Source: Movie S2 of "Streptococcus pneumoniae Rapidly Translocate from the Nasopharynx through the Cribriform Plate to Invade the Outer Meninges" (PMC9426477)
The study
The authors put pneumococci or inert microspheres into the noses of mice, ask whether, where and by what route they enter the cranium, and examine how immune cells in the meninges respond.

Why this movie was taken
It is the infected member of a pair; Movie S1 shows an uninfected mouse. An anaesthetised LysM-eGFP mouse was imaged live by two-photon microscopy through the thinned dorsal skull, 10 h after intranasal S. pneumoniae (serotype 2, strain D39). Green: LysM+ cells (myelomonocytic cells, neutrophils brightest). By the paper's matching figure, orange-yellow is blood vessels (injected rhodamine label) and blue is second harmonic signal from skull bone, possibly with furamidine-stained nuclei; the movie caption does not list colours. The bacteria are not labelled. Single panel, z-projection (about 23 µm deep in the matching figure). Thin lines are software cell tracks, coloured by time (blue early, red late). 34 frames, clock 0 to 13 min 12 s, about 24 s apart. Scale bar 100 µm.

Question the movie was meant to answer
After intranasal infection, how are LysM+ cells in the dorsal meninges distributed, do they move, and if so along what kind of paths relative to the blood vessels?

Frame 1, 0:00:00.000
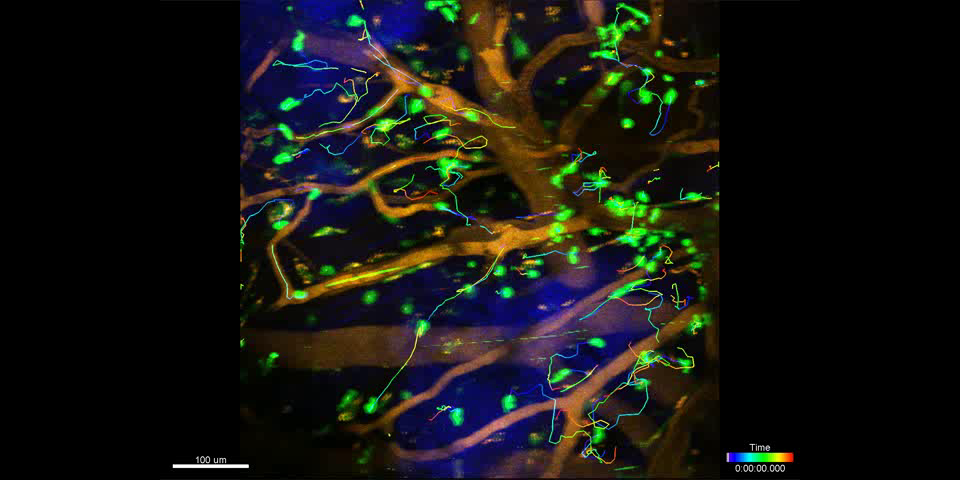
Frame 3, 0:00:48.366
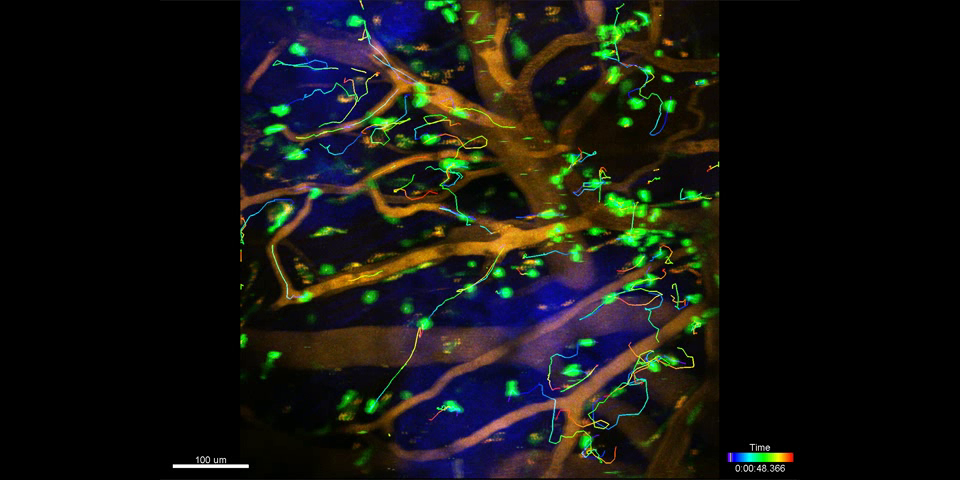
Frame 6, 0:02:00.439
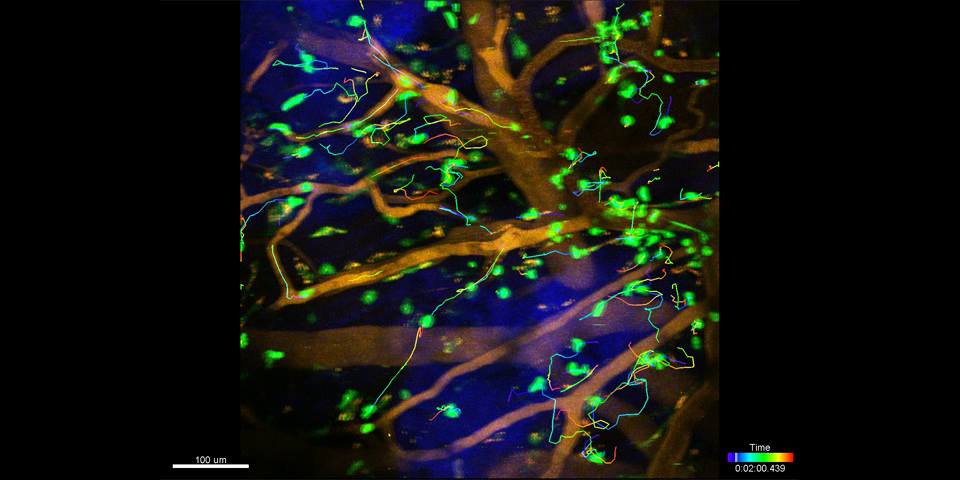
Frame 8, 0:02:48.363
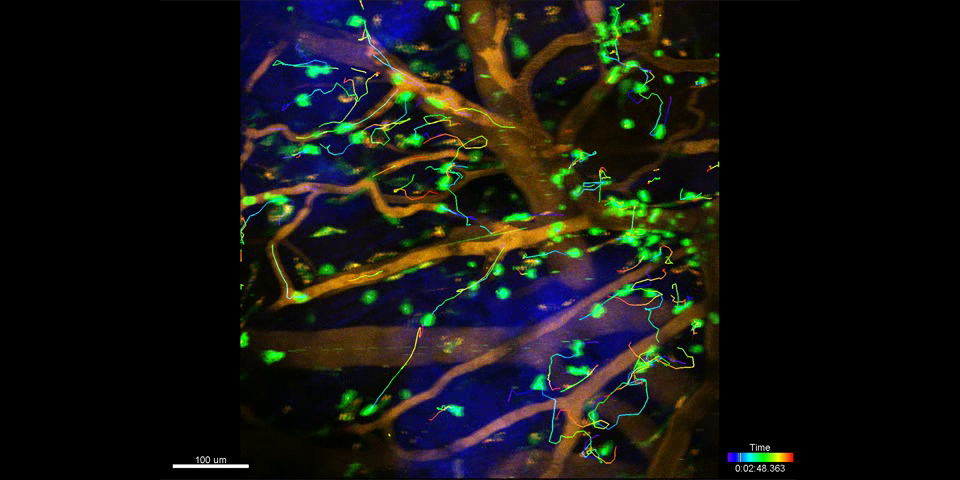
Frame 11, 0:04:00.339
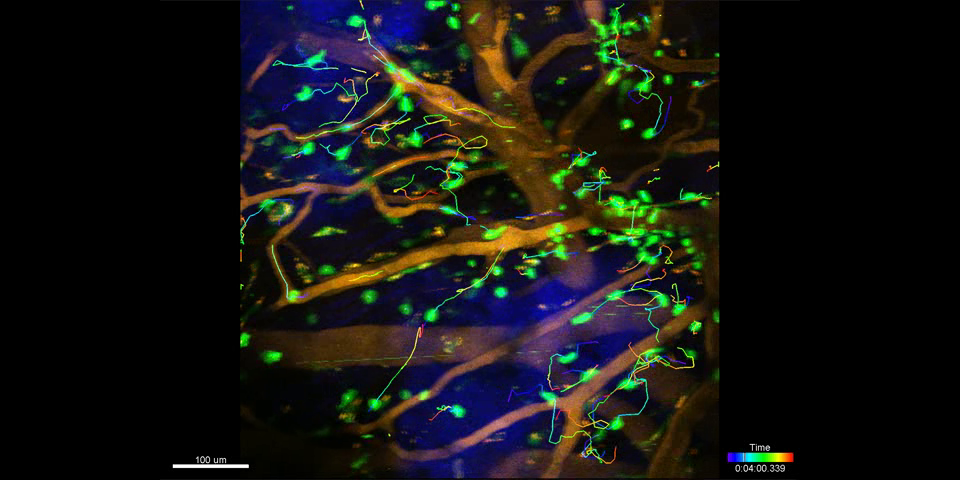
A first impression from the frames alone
Successive LysM+ cells use the same nearly straight route across a wide vessel. Seen: the software tracks and cell positions lie along one line that ignores the wide vessel's direction. One cell reaches the central vessel around frame 22, another progresses along the line, and a late cell crosses the wide vessel in frames 29-34. Rounded neighbours beside the route stay put. Inference: a hidden linear structure may guide them, such as an unperfused or dye-poor capillary, a collagen bundle, a lymphatic or nerve, or a trail left by the leading cell.

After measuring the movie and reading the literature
Three immune cells share one hidden track
In the brain coverings of one infected mouse, three immune cells travelled one behind another along a single thin line towards a blood vessel, the front two almost exactly in step, which suggests but does not prove that they were in or along a small vessel that the dye did not show.

What speaks against a hidden vessel comes first. The same measurement that detects three thin vessels finds no dye along the two testable dark stretches of this route. An ordinary plasma-filled capillary within the imaged depth is therefore disfavoured. Lumen, flow, depth and endothelium cannot be tested in a projected movie.

The observation itself is confirmed and needs narrowing. Three LysM+ cells, in one movie of one mouse, lie on one nearly straight line of about 290 µm ending at the central vessel. They run mostly end to end: the rear cell finishes 2-3 pixels from where the middle one began, and only the middle cell, in three frames, retraces the leader, over about 45 µm. Such retracing is not unique, since five other ordered pairs meet the same loose criterion. Straight travel is rarer: 1 of 21 other motile tracks is as straight as the least straight of these three. Neighbouring cells stay still, so drift is not the cause.

The timing is the most unusual part. Over the first 19 frames the leader and the middle cell advance equally with a gap of 57.8 ± 1.0 pixels. With the three cells removed from the comparison, 0 of 78 other pairs keep step as closely; with speed scaled out, 1 of 78 does. Later the rear cell backs up and surges, and the middle cell does so about two frames later. No other pair of 55 matches that lagged correlation (0.72). It rests largely on one episode, however: without it the value is 0.51, near the 95th percentile of other pairs. Three of 11 other cells also back up at that time, and the middle cell backs up 4-6 µm off its forward path.

The upper end of the line does lie in a faint dye-filled side branch, where the leader sped up and vanished. I infer, at about 55%, that the cells are inside a small vessel that is blocked or cut off from dye. Crawling along the outside of a vessel or in a tissue cleft is the main rival, at 25%. A collagen fibre is not visible, but nerve and lymphatic guides are unlabelled and untested. A trail left by the leader is testable only on those 45 µm.

Fig. 4C of the paper draws these tracks and the text notes directed trajectories, some outside vessels; the passages read do not comment on this route. Fig. 2 and Fig. S3 do not show this field. Nearest is a study of consecutive neutrophils in capillaries of other organs. What is left as new is a single three-cell meningeal example. The other two movies are not fair tests.

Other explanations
1. Crawling along the outside of a thin vessel or in a perivascular/tissue cleft leading to the branch: about 25%. For: no dye, most steps near the paper's mean crawling speed (10.4 µm/min), paper reports cells along vessel outsides. Against: close step-keeping and sequential reversal need another cause.
2. Collagen, nerve or lymphatic guide: about 12%. For: no dye. Against: no bright second-harmonic line (blue near minus flank -1.3 and -8.5; shifted copies -0.8 to 5.0 and -5.5 to 11.5), though overlay colour bleeding limits this test; nerve and lymphatic are unlabelled here.
3. Trail left by the leader: about 4%. Testable only on 43-46 µm of one follower; not refuted there, but it cannot explain C, or B before frame 32, unless unseen earlier cells passed.
4. Chance alignment in projection: about 4%. Retracing alone would not exclude it (5 other hits), step-keeping and the 2-3 px end-to-start match argue against it.
5. Drift or drawing artefact: rejected; neighbours stay put and cells move under static overlays.

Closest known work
- PMC7220926 (opened in part) is nearest: consecutive neutrophils in lymph-node and liver capillaries and in microchannels; the first alters hydraulic resistance and can displace fluid. Same: successive neutrophils in narrow channels. Differs: it concerns alternate choices at forks. Left as new: a three-cell file on one unbranched meningeal route with two cells in step, one example, lumen unproved.
- PMC8754422 (review, opened in part): leukocytes, chiefly neutrophils, stall brain capillaries; cortex, arrest rather than slow advance.
- PMC7753044 (opened in part): LysM-GFP neutrophils in LPS-inflamed brain return to vessels; differs in mechanism and no file described in the passages read.
- PMC5595162 (opened in part): meningeal imaging; T cells moving parallel to large vessels.
- PMC10495839, PMC8962364: capillary stalls; seen only in search results, not opened.

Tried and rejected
- Phase-correlation drift: locked on to overlay; replaced by neighbours.
- 91-pair comparison: contained copies of A, B and C; replaced by 78 clean pairs.
- Rigid fluid column: zero-lag C-B rho 0.15.
- Circular-shift test: autocorrelated; replaced by 55 other cell pairs.
- Dye along the whole route: absent, with working positive controls.
- Retracing as proof of a shared guide: 5 other pairs also meet the criterion.
- Cell elongation along the path: inconsistent.

